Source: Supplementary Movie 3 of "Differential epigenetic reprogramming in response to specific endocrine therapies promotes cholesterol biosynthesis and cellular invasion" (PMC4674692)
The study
The authors keep human ERα-positive breast cancer cells (MCF7) under long-term endocrine therapy to obtain related lines resistant to different treatments. They compare the lines' gene activity, chromatin and behaviour, including movement and invasion.

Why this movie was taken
It is one of a set showing the same 3D assay in different lines: parental MCF7, tamoxifen-resistant MCF7T, fulvestrant-resistant MCF7F (this movie) and long-term oestrogen-deprived LTED. Fulvestrant binds ERα and leads to its degradation. In the methods, cells are left in hanging drops for 5 days to form 3D bodies ("organoids"), which are moved into Matrigel drops in well plates, with medium containing the relevant drug, and followed in real time. The image is a single grey transmitted-light view; no fluorescent marker is described. No clock, label or scale bar is seen in the first and last frames. The frame interval and total duration are not stated; the paper's area measurements compare day 2 with day 0. There are 140 frames.

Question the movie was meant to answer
Do fulvestrant-resistant cell bodies embedded in Matrigel spread into the surrounding gel, or not?

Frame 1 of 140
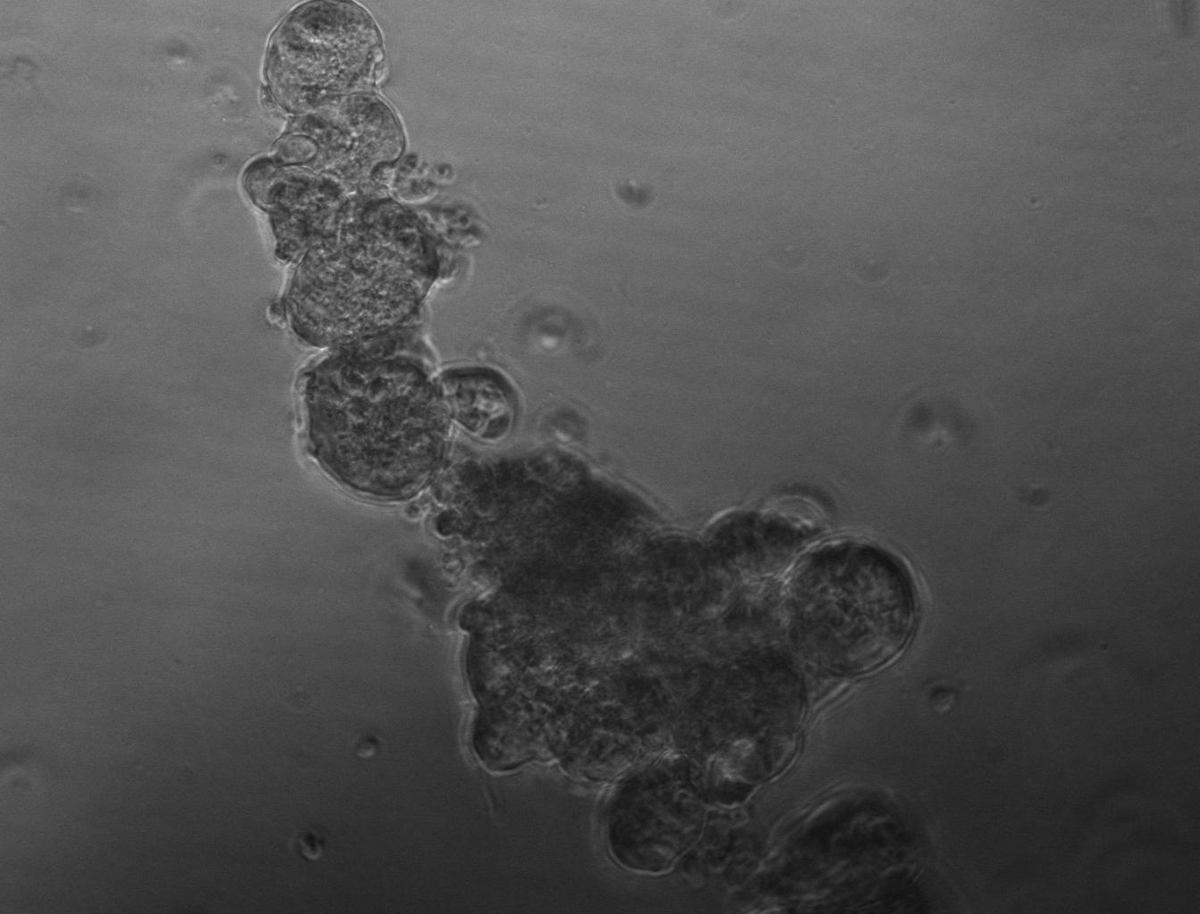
These are fulvestrant-resistant MCF7 cells, luminal breast epithelial cells that lived for months with a drug that destroys ERα and so must sustain growth with little oestrogen signalling. In a hanging drop they have no surface to attach to, so they stick to one another; in MCF7 cells this cohesion rests largely on E-cadherin junctions linked to cortical actin. Matrigel now surrounds them with laminin and collagen IV, which integrins can grip. To invade, cells at the rim would have to extend protrusions, pull on or digest the matrix, and either loosen their junctions or move out as connected strands. The movie tests whether they do.

At the start the cells are compact and cohesive. Several rounded bodies adhere in a chain that joins a larger lobed mass, dark because many cell layers block the light. Most lobes have smooth, convex borders on which single cells are hard to pick out, as expected where junctions and cortical tension pull the surface tight. A few clear, blister-like bulges may be fluid-filled cavities or swollen cells. Small round bodies cling to the sides, probably loosely attached or dying cells, and others lie scattered in the gel. I see no clear invasive strands, so this outline is the baseline for any later spread.

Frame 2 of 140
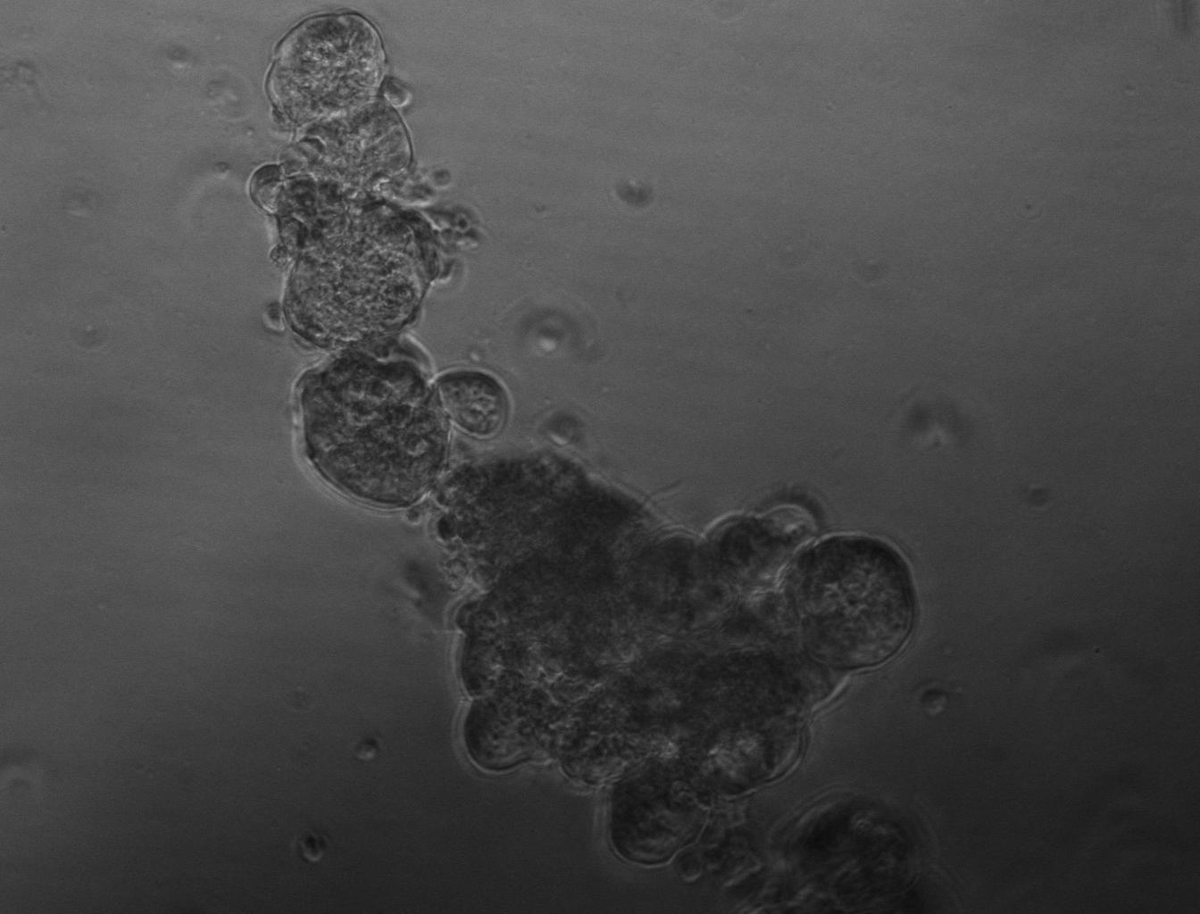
The cell bodies stay compact, with at most a slight draw together and no spread. The end lobe of the chain shifts toward its neighbours, and the small side bud has become slightly smaller and rounder. The loose bodies nearest the chain shift the same way by a smaller amount, so drift of the gel explains part of this; the spots that do not move at all are probably dirt on the optics and cannot rule drift out. Any remaining inward pull could come from actomyosin tension passed between cells through their junctions, though settling after transfer into the gel or a slight tilt could do the same.

The clear blister on the second lobe is no longer distinct, and the one beside it is smaller. If these were fluid-filled bulges, they may have drained or been drawn back, but a cell rolling out of focus would look similar. The lower lobe of the large mass now has a rounder, better-defined border, also consistent with surface tension. A fine line beside the mass's lower border vanishes while another appears beside its upper border, so these look more like loose fibres than steady protrusions. No cells have clearly advanced into the Matrigel.

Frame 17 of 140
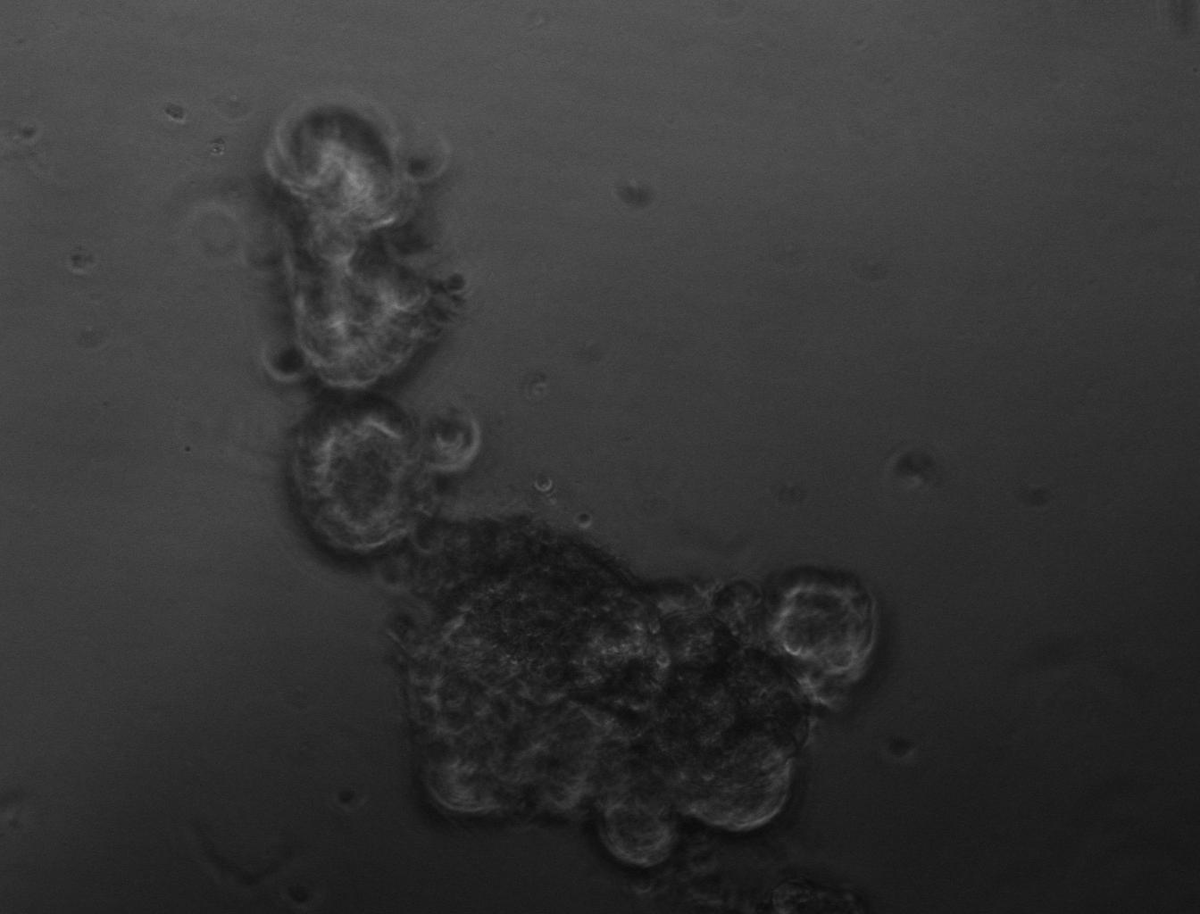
The outer end of the chain is coalescing. The end lobe and the small lobe just beneath it start as two bodies with clear grooves on both flanks; the grooves fill, and the pair draws up into one shorter, continuous ovoid. A small round body stays wedged between this ovoid and the next large lobe. Cohesive tissues often fuse in this way, as new cell contacts and cortical tension reduce the exposed surface, although fusing spheroids of other cell types only partly follow the liquid-drop picture (PMC7387529).

The gel drifts at the same time: loose bodies near the chain, the middle lobe and the large mass all shift by a similar amount. The end lobe travels about one and a half times as far, so the shortening of the chain is concentrated at the end where the lobes fuse, rather than being a pull along its whole length. The side bud and the outer lobe of the large mass look smaller, and granular texture gives way to bright folds, but the tissue is also leaving focus, so I would not infer tighter packing from these. The large mass stays attached and lobed. I see no strands or single cells clearly entering the Matrigel.

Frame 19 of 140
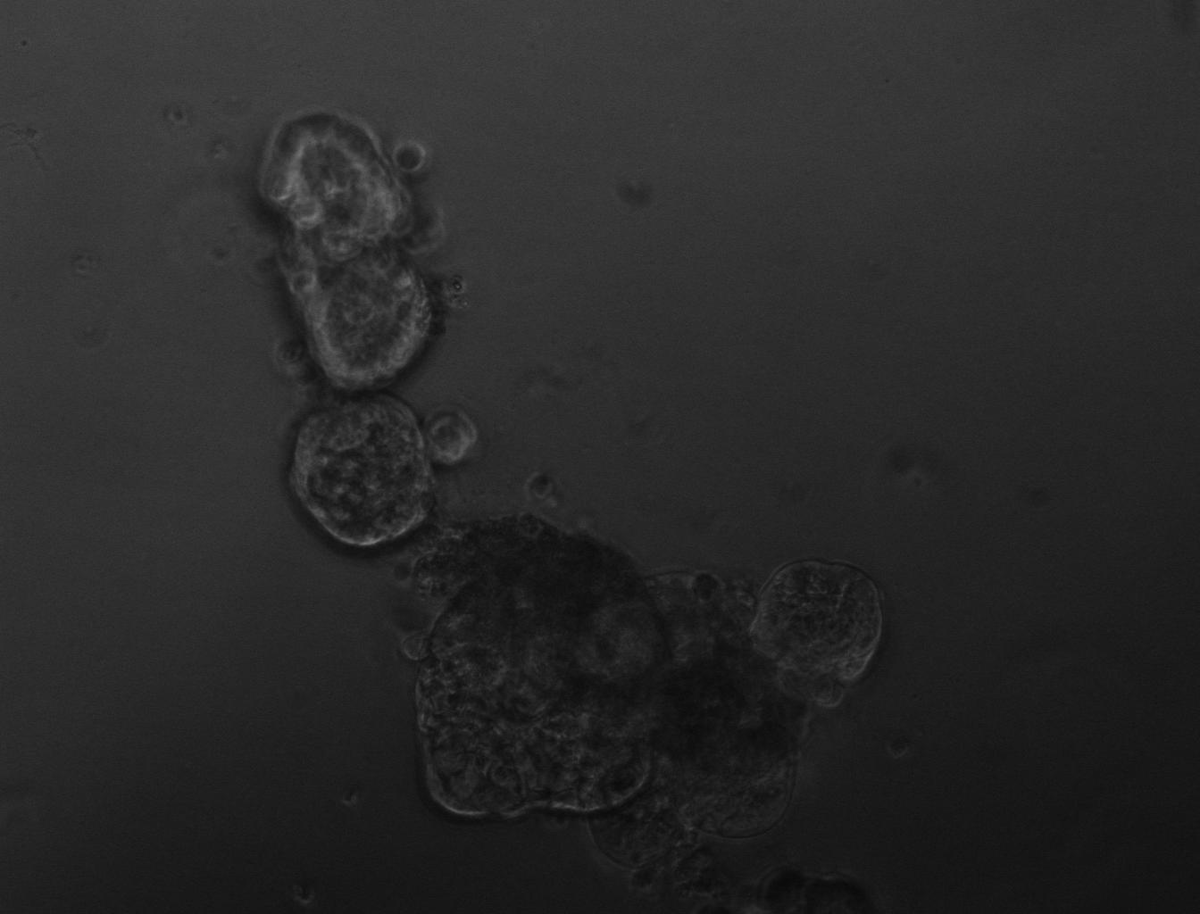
The cell bodies stay cohesive and show no sign of invading. An abrupt refocus accounts for most of the change and now gives a better view of their rims. The end lobe and the small lobe once beneath it remain one rounded body at this sharper focus, so their coalescence is not a product of blur; the bright folds and at least part of the outer lobe's shrinkage are. The merged end lobe and the next lobe touch but remain recognisable as separate bodies, so junctions join them without having remodelled them into one sphere.

The lobe next to the large mass and the outer lobe on its far side again show granular, closely packed cells inside a continuous, smooth border, as expected if junctions and cortical actin still hold the surface cells together. The large mass now resolves into overlapping bodies at different depths. Small round bodies still cling to the sides, probably loose or dying cells. With the refocus, a faint sinuous strand comes into view in the gel beside the middle lobe. It touches no cell body, so it is probably loose fibrous material. No protrusions or strands leave the sharply seen borders, though rims at other depths remain unclear.

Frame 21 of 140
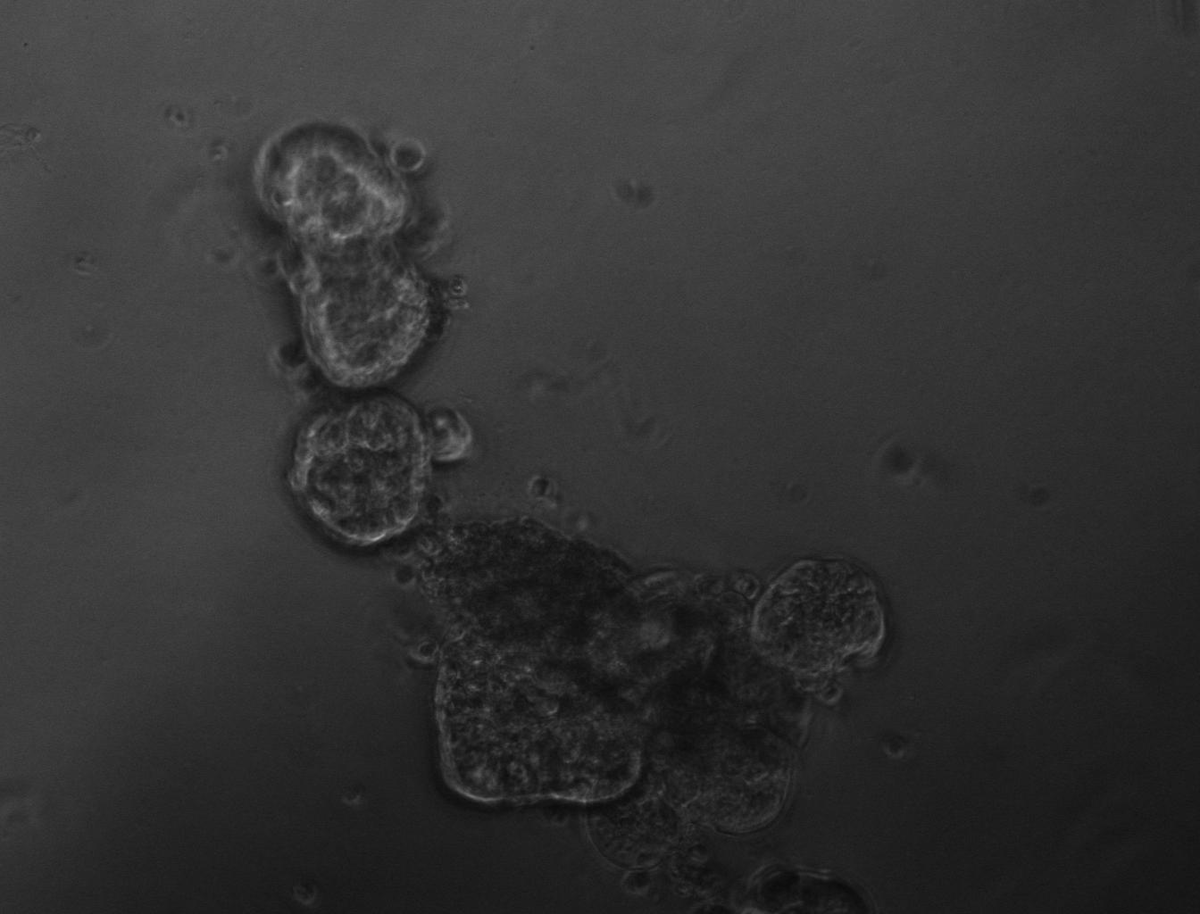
The large mass is drawing inward rather than advancing into the gel. Its lower lobe narrows by roughly a tenth, and its side and bottom borders step inward over both intervals while nearby loose bodies barely move, so gel drift cannot account for it. The scalloped lower edge also straightens, as expected if junction-linked actomyosin tension pulls the surface cells into a tighter sheet. Fluid loss could shrink the lobe too, and because focus is still changing, a narrower slice of a rounded body may account for some of the change.

Contraction is not uniform. The lobe next to the mass keeps its size, but its cells now stand out as rounded bumps and one bulges slightly from the outer side, perhaps a surface cell rounding or blebbing. The outer lobe is about as wide as before, with a small notch beside its clinging cells. The end lobe draws slightly toward its neighbour. None of these local changes extends into a protrusion or strand in the Matrigel.

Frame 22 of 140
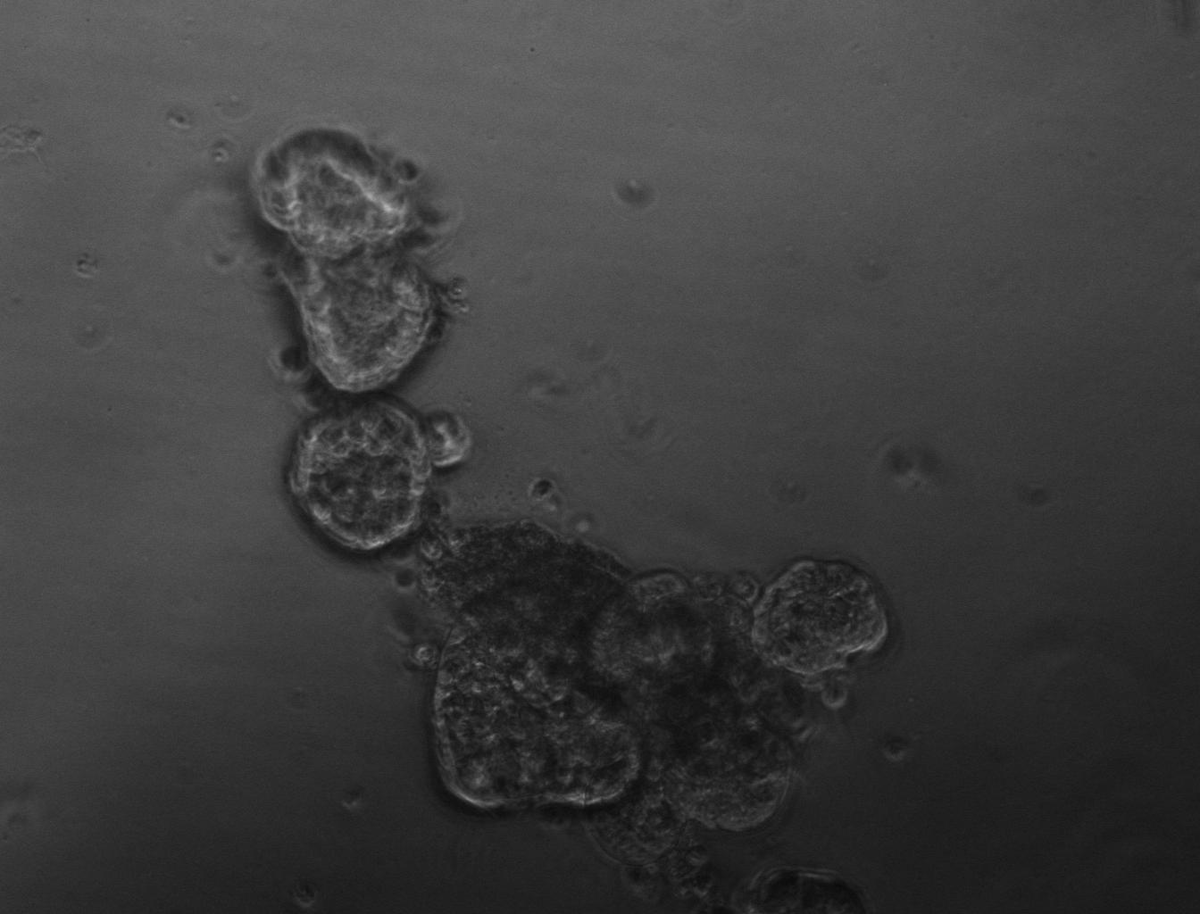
The cell bodies remain cohesive, and the inward draw of the large mass has paused. Its lower lobe keeps its width and its taut outer border, so the earlier narrowing neither continues nor reverses. Focus has shifted again, resolving a rounded body within the mass and coarser, cell-sized bumps in the lower lobe, so these are probably existing cells at another depth rather than new growth.

The outer lobe shows the clearest local change: the notch beside its clinging cells opens into a slanted, shallowly indented edge, while its far and upper borders barely move. Surface cells there may be tightening or rearranging under cortical tension, although the new focal plane could account for part of it. The chain lobes and the side bud shift together by nearly the same small amount as the loose bodies in the gel, so this is mostly drift and gives no evidence of further pulling along the chain. No strand or separate cell advances into the Matrigel from the rims that can be seen clearly.

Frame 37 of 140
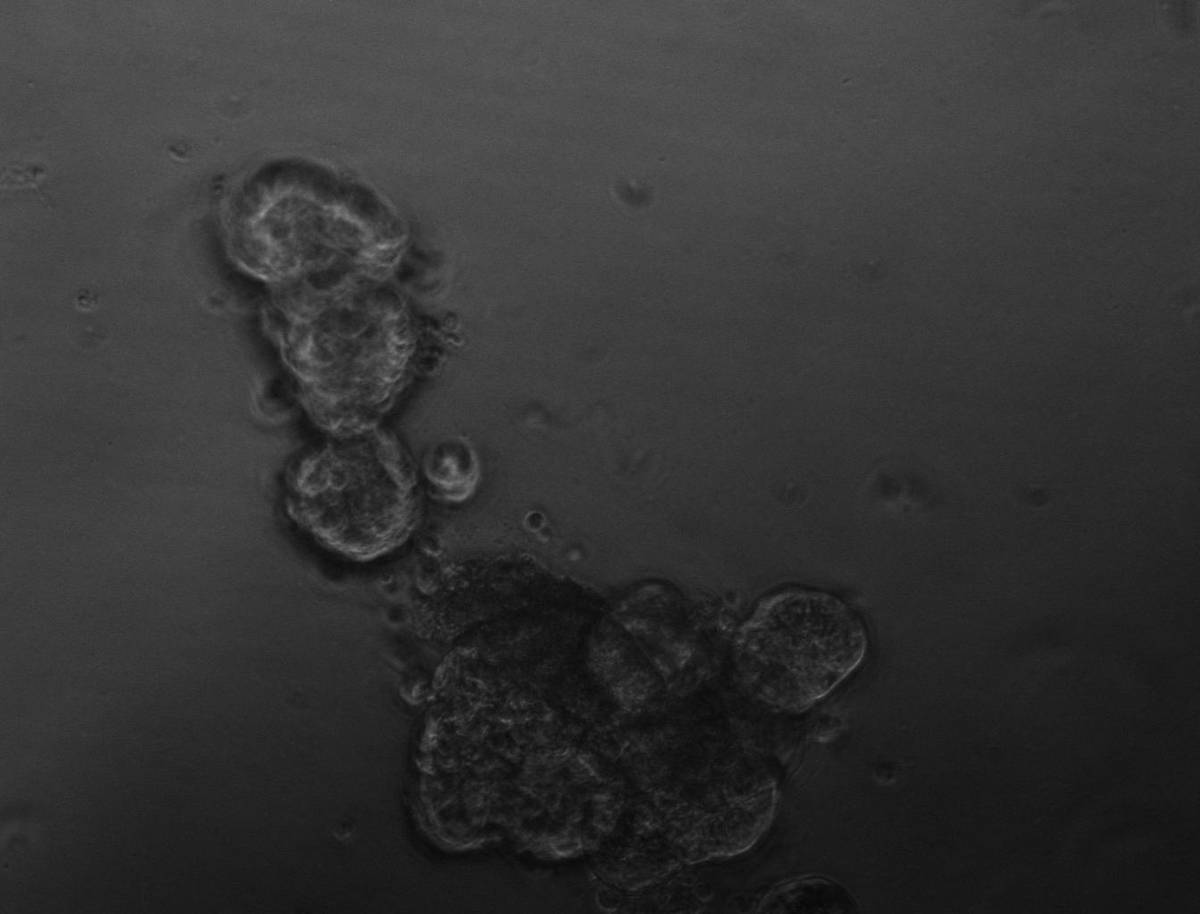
The cell bodies continue to round up and press together, while the one contact that breaks yields no invader. The side bud loses its broad contact with the middle chain lobe and then sits beside it as a separate round body, leaving a narrow gap that persists through several focus changes. The bud moves only as far as the gel does, so weakened adhesion or the lobe drawing away is likelier than migration, although contact at another depth could remain.

The lobes and loose bodies sink together, so gel or stage drift explains that part of the movement. Beyond it, the end lobe moves sideways, away from the side bud, where the gel hardly does, so the chain begins to swing. The second lobe presses onto the middle one, and the outer lobe moves toward the mass as its indented edge becomes smoothly convex, as junctional cohesion and cortical tension would produce. The lower lobe bulges slightly outward and develops a basal notch, possibly from settling or refocusing. The sinuous strand near the chain keeps its form and sinks with the gel, as loose embedded material would. No strand enters the Matrigel from a cell body.

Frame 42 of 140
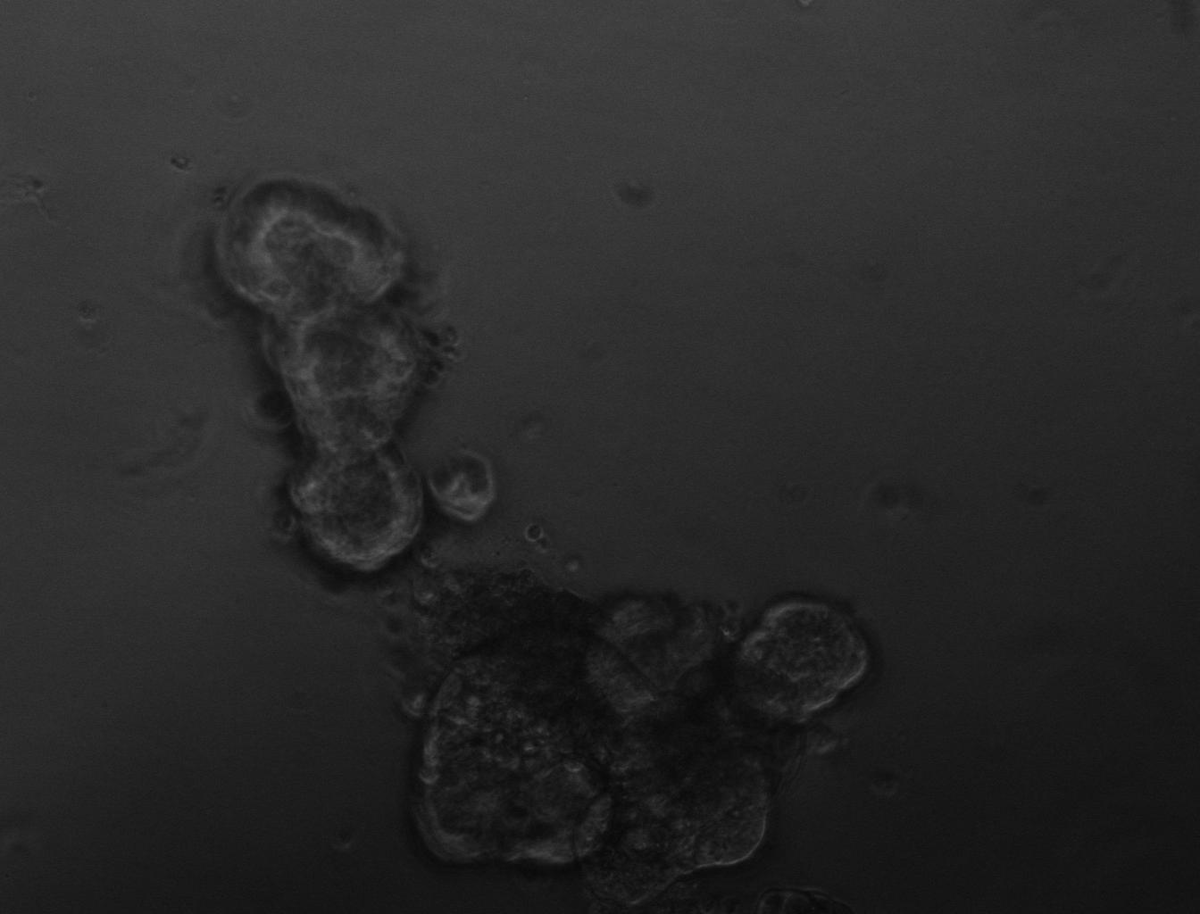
The cell bodies still hold together without invading, and the chain keeps drawing in slowly. Most scattered bodies drift the same way by a similar amount, but the end lobe moves roughly twice as far toward the large mass, so the chain shortens slightly beyond drift. Continued actomyosin pull through the remaining cell contacts is probable, although settling or tilt could also contribute. The side bud drifts down and slightly outward and stays separated from the middle lobe by a narrow gap, so nothing here shows that it is still attached, though contact at another depth is possible.

The lower lobe now has a smooth, taut outline and its basal notch is gone, which makes that notch more likely a focal-plane effect than a lasting change in shape. The outer lobe keeps its size, with only slight rim dimples.

The sinuous strand in the gel breaks into short pieces within a frame and is soon gone. A faint streak then appears beside the middle lobe for one frame, and a similar one lies well away from it in the next. Such fast breakup and displacement suggest loose drifting material rather than an invasive strand, though a motile cell cannot be excluded.

